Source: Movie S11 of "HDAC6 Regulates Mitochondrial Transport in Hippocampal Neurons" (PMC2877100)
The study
The authors culture hippocampal neurons (rat cultures are named in the methods), film fluorescently tagged mitochondria in axons, and test whether drugs acting on the deacetylase HDAC6 or on Akt-GSK3β signalling affect their transport.

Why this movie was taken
It is the middle part of a three-movie series on one drug: one hour before (S10), first hour after (S11, this file) and second hour after (S12) adding lithium chloride (LiCl, 10 mM), used as a GSK3β inhibitor. A segment of axon was filmed, with a short break to add the drug. Red is MitoTurboRFP, delivered by lentivirus, which labels mitochondria; nothing else is labelled. Single panel, widefield fluorescence, 63x oil objective, 37°C. One frame every 10 s for about one hour (360 frames); the printed clock runs from 00:00:00 to 00:59:49 (h:min:s). No scale bar is given.

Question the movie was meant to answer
How do mitochondria in the axon behave during the first hour in LiCl: which move, which stay still, how far, how fast and in which direction?

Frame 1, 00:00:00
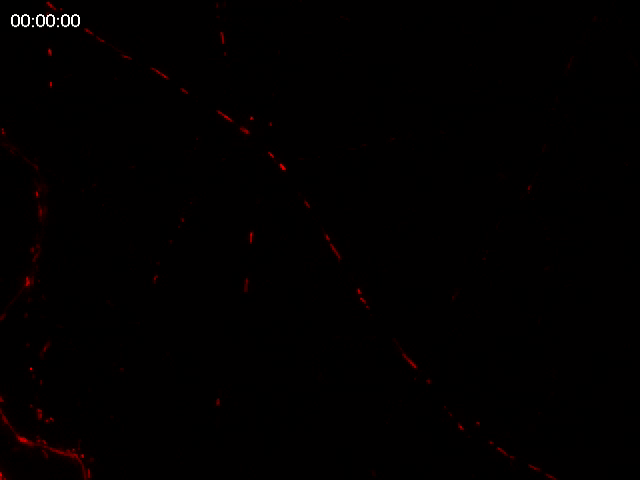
The system is a hippocampal axon supplying its own length with mitochondria. MitoTurboRFP labels only those organelles, so the axon shows itself as a file of separate rods and dots, each rod lying along the axon's axis with unlabelled stretches between. That spacing fits a thin process holding mitochondria roughly in single file. Sparser files mark other neurites, and the crowded, partly continuous signal at one edge of the field is probably a dendrite or a neurite bundle.

In axons generally, kinesin-1, coupled through Miro and TRAK adaptors, carries mitochondria outward along microtubules, and dynein returns them. Many others stay docked, helped by anchors such as syntaphilin, and serve as local sources of ATP and calcium buffering. GSK3β can phosphorylate motor-associated proteins and microtubule-binding proteins, so inhibiting it could change how many mitochondria move, how long they pause or how fast they run. LiCl also affects other targets, including inositol phosphatases, so any response would not be specific to GSK3β.

By the file's label, LiCl has only just been added; the deposited before-drug file holds this same recording, so the label cannot be checked against it. The mitochondria are discrete and spread along the whole visible axon, with no obvious pile-up or widespread swelling. One frame cannot separate docked from moving organelles, and with no identifiable cell body in view, outward and inward cannot yet be assigned.

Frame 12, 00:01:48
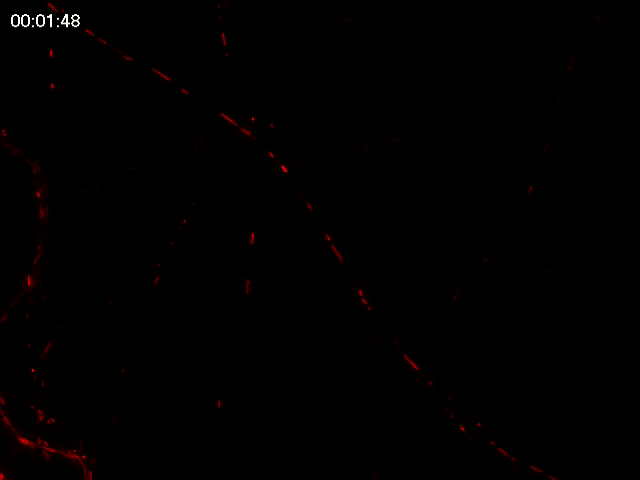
The axon is holding nearly all its mitochondria in place. Most rods along the main axon keep their order and spacing over this interval of nearly two minutes, once a small shift shared by the whole field is discounted. They are probably docked, though long pauses would look the same.

One rod in the main axon creeps forward by much less than its own length, narrowing the gap to its neighbour. That could be a weakly pulling motor or slack in a tether, and it falls well short of a transport run.

The clearest movement is in the curved neurite near the crowded bundle. A small mitochondrion leaves a cluster there and travels away from the bundle, reaching a stationary neighbour after about a minute; a spot appearing farther along late on may be the same organelle passing it. Microtubule motors are therefore still working, but one runner this soon after LiCl cannot show a drug effect, and its motor stays unknown without neurite polarity.

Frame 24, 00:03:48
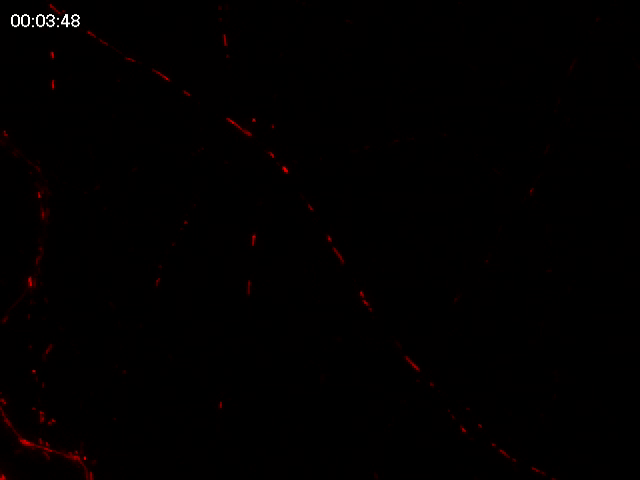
Motors are still carrying the first runner along the curved neurite. The mitochondrion passes beyond the bend and covers several of its own lengths in under a minute, still heading away from the crowded bundle. Its path is unbroken from the earlier run, so the sparse stretch of neurite toward the clock is the curved neurite's continuation and not a separate process.

The run ends at a resident mitochondrion by about 03:08. The two then look like one spot, briefly like two, and finally like one longer rod. The traveller has therefore paused, perhaps docking through anchors or responding to local calcium, which can arrest motors through Miro in other work. The longer rod could mean fusion, but close contact looks the same at this resolution and nothing here shows matrix mixing.

In the main axon, the creeping rod keeps advancing until the gap to its neighbour has almost closed, again without a sustained run. Most other axonal mitochondria hold their spacing, so mobility remains confined to a minority, with no LiCl effect yet distinguishable.

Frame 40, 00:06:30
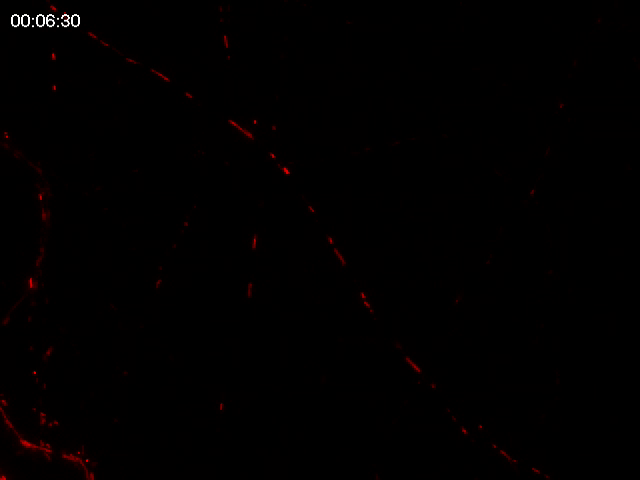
Motors are carrying another mitochondrion, this time in the faint neurite on the far side of the main axon from the crowded bundle. The organelle covers more than the length of the longest main-axon rod in under a minute, arriving by about 04:38, then holds its place to 06:30. Such a run-then-pause pattern probably reflects motors disengaging or the organelle being caught by an anchor.

In the curved neurite, the first runner ends its pause and runs on. The longer rod it formed with the resident persists to about 04:38; by 05:00 a small mitochondrion has left that rod toward the clock, and by 05:20 it has passed the last resident and is leaving view. The resident it left is compact again. The pause of under two minutes was therefore contact with a docked neighbour, and stable fusion is unlikely.

In the bundle, labelled signal separates to leave a gap, probably as an overlapping mitochondrion shifts. Most main-axon mitochondria keep their spacing, apart from one rod edging along by a fraction of its length. Stationary organelles still dominate, and no LiCl-specific change is distinguishable.

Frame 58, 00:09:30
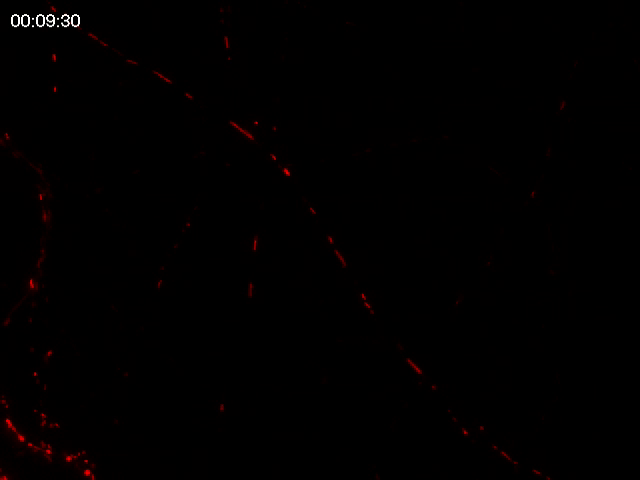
Mitochondria in the crowded bundle abruptly change shape, while those in the main axon do not. At 07:00 the bundle still holds long, partly continuous threads. By 07:30 they are becoming uneven, and by 08:00 they have turned into a row of rounded beads, which persists to 09:30. Such a rapid, local change probably reflects calcium overload or loss of membrane potential in that neurite; in other neurons, calcium influx activates Drp1 and fragments mitochondria as neurites bead (PMC6148003). Swelling of the neurite into varicosities could look similar. Without a matrix-mixing or membrane label, I cannot tell true fission from constriction. Small mitochondria just beside the bundle stay crisp, so defocus is an unlikely explanation.

Transport goes on elsewhere through the same minute. In the faint neurite, a small mitochondrion leaves its place near the end farthest from the main axon at about 07:10 and by 08:20 has covered about three times the length of the longest main-axon rod, stopping where the earlier runner rests. Main-axon rods keep their form and nearly all their spacing. All these neurites share the LiCl bath, so the drug alone does not explain why only the bundle responded; local stress in that neurite remains possible.

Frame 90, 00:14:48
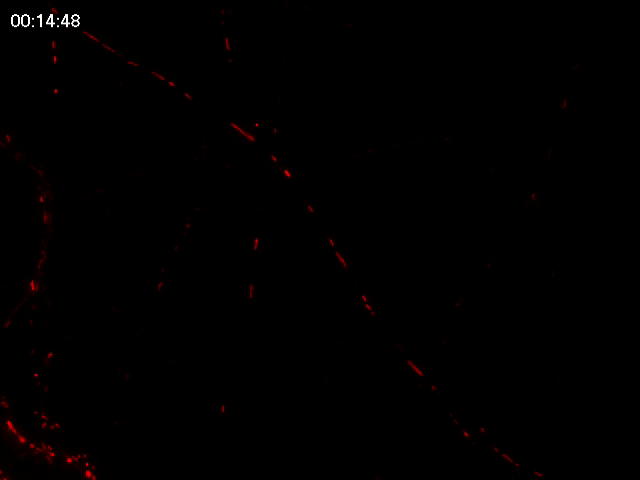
The axon is remodelling one of its resident mitochondria while keeping nearly all the others in place. In the main axon, a long rod on the clock side of the longest rod begins to thin near one end by about 11:18. By 12:08 it has become a longer piece and a short one, and the gap lasts to 14:48. Fission, probably through Drp1, would fit, but two end-to-end mitochondria pulling slightly apart would look the same. The short piece has not travelled away, so any division has not yet released a mobile organelle.

Motors make a sustained run in the faint neurite. From about 12:00 a small mitochondrion comes up this process from the bundle side of the main axon, and by about 14:30 it has crossed over the axon and carries on, covering more than four times the longest main-axon rod's length in three minutes. It does not join the main axon's file, so the two processes simply cross. In the curved neurite's far end next to the clock, another mitochondrion joins the two residents by 14:48. Another main-axon rod edges back by about its own length or less.

The bundle mitochondria stay beaded, with no return to threads, so that change was not a brief fluctuation. Movement is uncommon, and without a pre-drug recording it cannot be attributed to LiCl.

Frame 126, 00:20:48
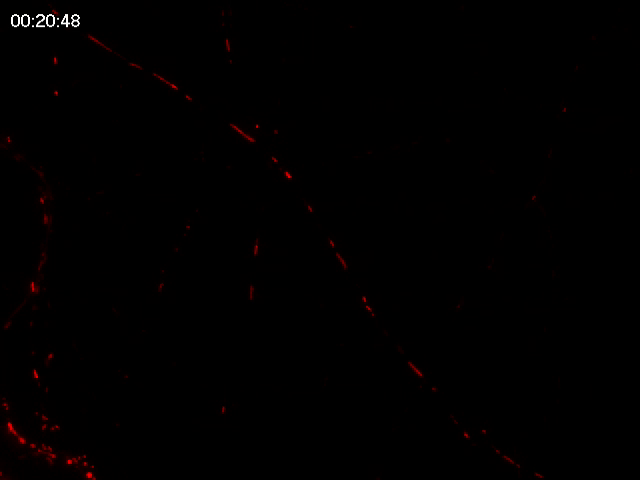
Motors send two mitochondria in succession along the curved neurite toward the bundle, the longest runs in that neurite so far. The first passes both residents beside the clock by 15:48; the second follows about 90 s behind and lies between those residents at 16:48. Both pause briefly at residents on the way, the first beside the brightest one near 18:20–19:00. By 20:20 the second has caught up, and they move on together as one longer streak, which at 20:48 lies over a compact resident near the bundle. The second covers about eleven times the longest main-axon rod's length in under five minutes. Two organelles keeping one direction suggest the same motor type on each, but which type remains unknown.

In the main axon, a slender mitochondrion enters from the clock end at about 18:10 and moves away from it. It fills the gap on the clock side of the divided rod at 19:48, and by 20:48 it covers the gap between that rod's two pieces. This gap closes by overlap, so it shows no refusion, and the earlier fission remains unproven.

In the faint neurite, the long runner comes to rest near 17:00, about twelve rod lengths from where it entered. The bundle stays beaded. LiCl has clearly not stopped transport, but whether it has increased it needs a baseline.

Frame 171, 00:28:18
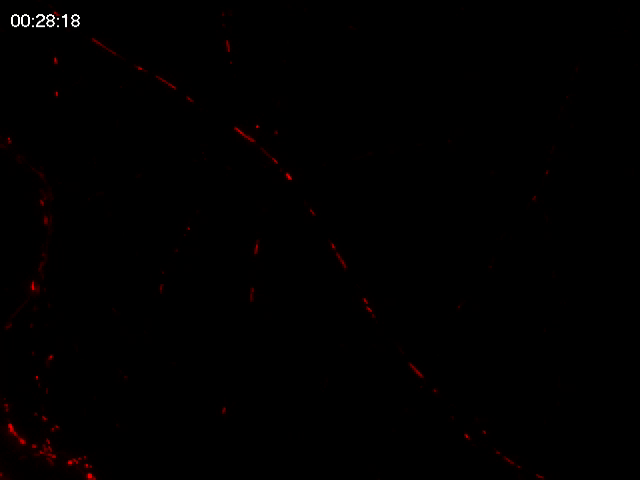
The two travellers in the curved neurite complete their run into the bundle. The streak over the resident moves on by 21:08, leaving that resident compact as before. In the cluster beside the bundle the two come apart by about 21:40: one continues to the bundle's far side by about 22:20, and the other waits, then enters the bundle at about 24:00. Their separation argues against lasting fusion. The neurite therefore still transports where it crosses the beaded bundle, so the damage seems confined to the bundle's own processes.

In the faint neurite, a small mitochondrion barely moves until about 21:40, then by 23:18 has covered about twice the length of the longest main-axon rod, toward the main axon. It stops short of a resident and stays there to 28:18.

In the main axon, the traveller leaves the divided rod's bright end and enters the longest rod by about 24:30. It projects beyond that rod from about 25:00 and separates from 27:40, so it probably paused there about three minutes beside a docked neighbour. The divided rod's two pieces close up again by about 27:40 with no traveller between them; renewed contact and fusion would look alike. Bundle mitochondria remain beaded, and a LiCl effect remains unresolved.

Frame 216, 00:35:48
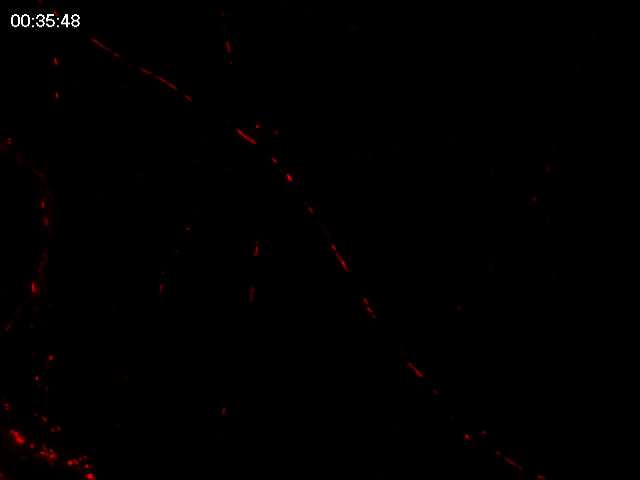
Motors now carry two mitochondria in opposite directions along the main axon. The earlier slender traveller, moving away from the clock end, has left its place beyond the longest rod by 29:38, overlaps the next residents at 30:48–32:00 and reaches the paired rods by about 33:00. It pauses there, and by 35:48 it projects from their far side. A fainter, faster mitochondrion sets out from a small resident well beyond the pair at about 31:50 and runs toward the clock. It passes the paused traveller near 35:00 and lies on the clock side of the pair at 35:48, having covered more than seven times the longest rod's length in four minutes. Axonal microtubules generally share one polarity, so opposite runs suggest kinesin and dynein are both active, though I cannot assign which is which.

On the clock side, a small mitochondrion and the divided rod come into near contact by about 30:48 and stay so; docking end to end or fusion would look alike.

In the bundle, the beaded row at the edge becomes a shorter, thicker clump between 29:38 and 30:48, probably through local retraction or clumping of mitochondria. Most others elsewhere stay docked, so any LiCl effect remains unresolved.

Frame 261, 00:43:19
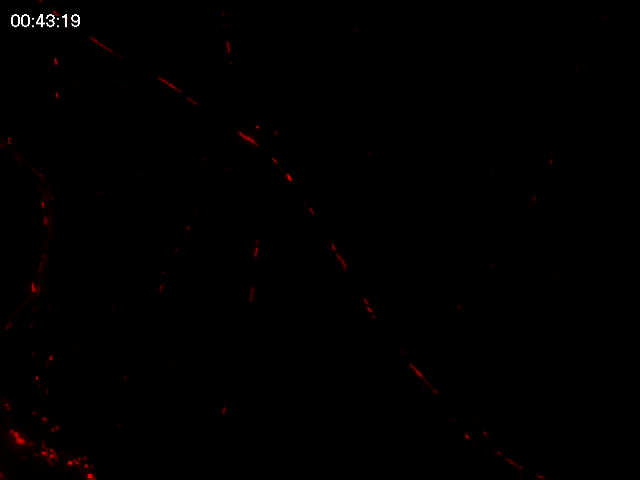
Motors carry three mitochondria along the main axon in both directions while most residents stay docked. The earlier traveller leaves the paired rods at about 37:50 after a pause of nearly five minutes, overlaps successive residents, lies just before the next long rod at 40:49 and emerges beyond it by 43:19.

The clock-ward mitochondrion keeps going without a long pause: between two residents at 37:00, beside the longest rod at 38:19, past the divided rod by 40:49 and out of view at the clock end by about 41:50. Its whole run covers about seventeen times the longest rod's length in ten minutes. Such uninterrupted travel contrasts with the stop-and-go of the outward traveller and may reflect a different motor or weaker docking.

The small mitochondrion beside the divided rod starts moving at about 36:30, also away from the clock end. It slides through that rod, lengthens the small resident just beyond it at 40:49–42:01, then leaves and reaches the longest rod by about 43:00. Its contact with the divided rod was therefore a pause, and stable fusion does not fit. Bundle mitochondria remain clumped and beaded. Bidirectional transport persists under the labelled LiCl treatment; any change in its rate remains unresolved.

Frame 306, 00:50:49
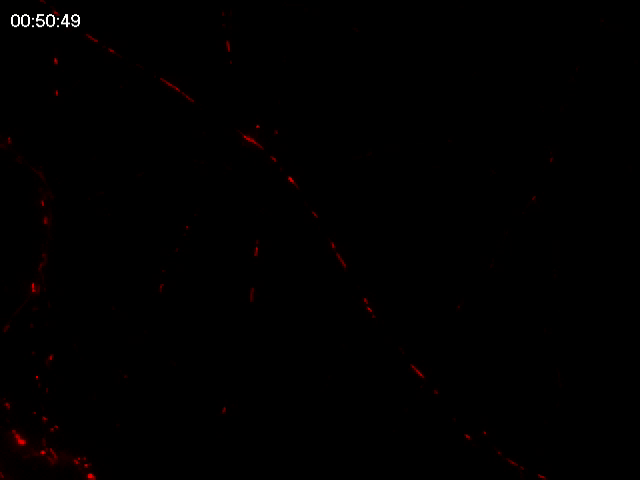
Motors carry three mitochondria away from the clock end along the main axon, while nearly all residents stay docked. The earliest traveller leaves the long rod it had just passed, lies between that rod and the next compact resident at 44:39–45:49, extends beyond that resident at 48:19 and nears the far end of the visible axon by 50:30. In all it covers about twenty times the longest rod's length in just over half an hour, pauses included.

The mitochondrion that entered the longest rod emerges beyond it at about 43:40 and stops at a compact resident by 45:40. Another enters from the clock end at about 44:30, pauses at the rod nearest the clock and leaves it by 47:01. It overlaps the divided rod at 48:19, projects beyond at 49:39 and touches the longest rod by 50:30. It is probably a different organelle from the clock-ward traveller, unless that one reversed out of view.

The rod nearest the clock shows as two separated pieces once its visitor leaves, which fits overlapping mitochondria moving apart better than fission. The divided rod and the small resident just beyond it still touch at 50:49, so that pair may have drawn together. Bundle mitochondria remain beaded and clumped. Transport therefore persists late in this hour, but its rate relative to baseline is unresolved.

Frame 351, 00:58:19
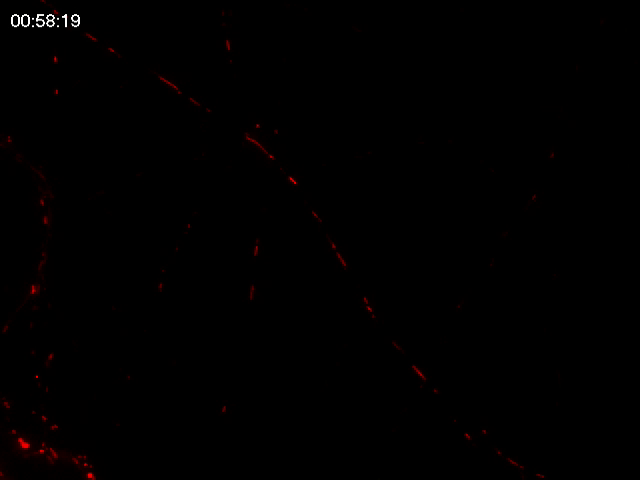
Motors keep mitochondria moving both ways along the main axon as the hour closes, while most residents remain docked. The slender mitochondrion that reached the longest rod extends beyond its far side by 52:01, rests there, and leaves at about 53:40. It then runs away from the clock end with hardly a pause, overlapping the paired rods near 56:00 and lying before the next long rod at 58:19: about seven times the longest rod's length in under five minutes. The organelle that had stopped at a compact resident sets off again near 56:50, after some eleven minutes, and is approaching the paired rods by 58:19. Long pauses therefore do not mean permanent anchoring.

One small mitochondrion goes the other way. At 54:19–54:39 it leaves the longest rod toward the clock and by 54:49 meets the small resident beyond the divided rod. A spot lies beside that resident from about 56:30 and may be the same organelle.

That resident separates from the divided rod by 54:39 and stays apart, so their earlier joining was contact or overlap. Bundle mitochondria stay beaded and clumped. Transport clearly persists under the labelled LiCl treatment, but any change in rate needs a pre-drug recording.

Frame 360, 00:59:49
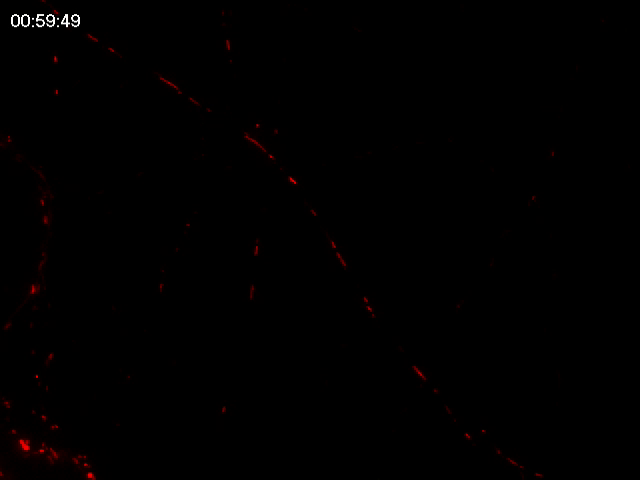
Motors carry the slender mitochondrion past the long rod on the main axon and onward, away from the clock end. It meets that rod by 58:39 and is lost in overlap with it. The next small resident then lengthens at 59:19, and a slender organelle separates beyond that resident by 59:39, continuing outward to 59:49. The rod and the resident stay in place. The run covers more than twice the longest rod's length in 90 s, which fits motor transport past docked neighbours rather than fusion or tether slack.

Nearer the clock, a second mitochondrion, small and faint, runs in the same direction. It has left its compact resident, shows as a spot before the paired rods at 58:39 and merges with their signal by about 59:20. Two organelles in the same axon are therefore moving outward at once, the leading one faster.

Bundle mitochondria stay beaded, and the clump at the edge gathers into a more compact mass. The hour ends with a few mobile, pausing mitochondria among many docked ones; whether LiCl changed their number or speed needs a true pre-drug recording.

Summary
The axon keeps most mitochondria docked, probably as local ATP sources and calcium buffers, while motors move a few past them. Most main-axon residents kept their order from 00:00 to 59:49. Two neighbouring rods crept together within minutes and looked like one long rod from 06:30 onward.

Runs occurred in every neurite followed. In the curved neurite, one mitochondrion ran away from the bundle and out of view (00:20–05:20, with a pause), and two followed each other the other way into the bundle (14:48–24:00). In the faint neurite, one ran about twelve rod lengths, crossing the main axon (12:00–17:00), and a similar run followed at 47:00–50:20. From 18:10, slender mitochondria repeatedly overlapped and left main-axon residents, mostly away from the clock end, with one full run toward it (31:50–41:50).

The bundle behaved differently: its threads rounded into beads at 07:00–08:00, partly clumped at 29:38–30:48, and never recovered. A neurite crossing it kept transporting.

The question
Most mitochondria stay still or creep (compare 00:00, 20:48 and 59:49). In the main axon, four followed organelles moved more than eight times the longest rod's length; three of them crossed most of the segment. One went outward from the clock end over about twenty rod lengths in 33 min (18:10–50:30), with pauses of minutes; one went toward the clock over about seventeen in ten minutes, nearly without stopping. Two later outward travellers were still running or had just reached the paired rods near the end. Sustained speeds were about 1.5–2 rod lengths per minute in the main axon and up to about four in the curved neurite.

Without a scale bar, I cannot give absolute speeds; without axon polarity, I cannot call runs anterograde or retrograde. The drug effect cannot be read here: the deposited S10 (before LiCl) is the same recording as this file, frame for frame, so there is no baseline and even this hour's label is uncertain. S12 (second hour), the same field, shows at least eight long main-axon runs, against three spanning most of the segment here. That suggests rising motility, but S12 is a brighter recording that reveals faint runners more easily, and time alone could contribute. Other work does not settle the expected direction: lowering GSK3β activity increased pausing in one neuronal study (PMC3215736), which also cites a report of the opposite. The true S10 and a vehicle control are needed.

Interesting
1. Bundle mitochondria bead within about a minute (07:00–08:00) while main-axon mitochondria keep their shape and a neurite crossing the bundle still carries runners (21:40–24:00). Local calcium overload or depolarisation could cause this. I am confident of the shape change, but not the cause. Calcium and membrane-potential reporters, Drp1 inhibition and a vehicle control would test it.

2. Outward travellers often pause at residents for minutes and then run on (25:00–27:40, 33:00–37:50, 45:40–56:50), whereas the clock-ward one passes the same residents with little delay. Residents may mark docking sites or calcium-rich zones that catch one motor more than the other. Confidence is high for the pauses, low for the direction difference, which rests on few organelles. Photoactivating single mitochondria, with syntaphilin and presynaptic markers and known axon polarity, would test it.

3. Joining and separating mostly come from overlap. The rod nearest the clock is two pieces at 00:00, continuous at 20:48 and two again at 59:49; the divided rod parts at about 11:30 and closes by 27:40; two curved-neurite travellers run as one streak at 20:20–21:10 and then separate. Only the two rods that joined by 06:30 stay joined, so they are the best candidate for fusion, with low confidence. Photoactivated matrix GFP and mitofusin knockdown would separate these.

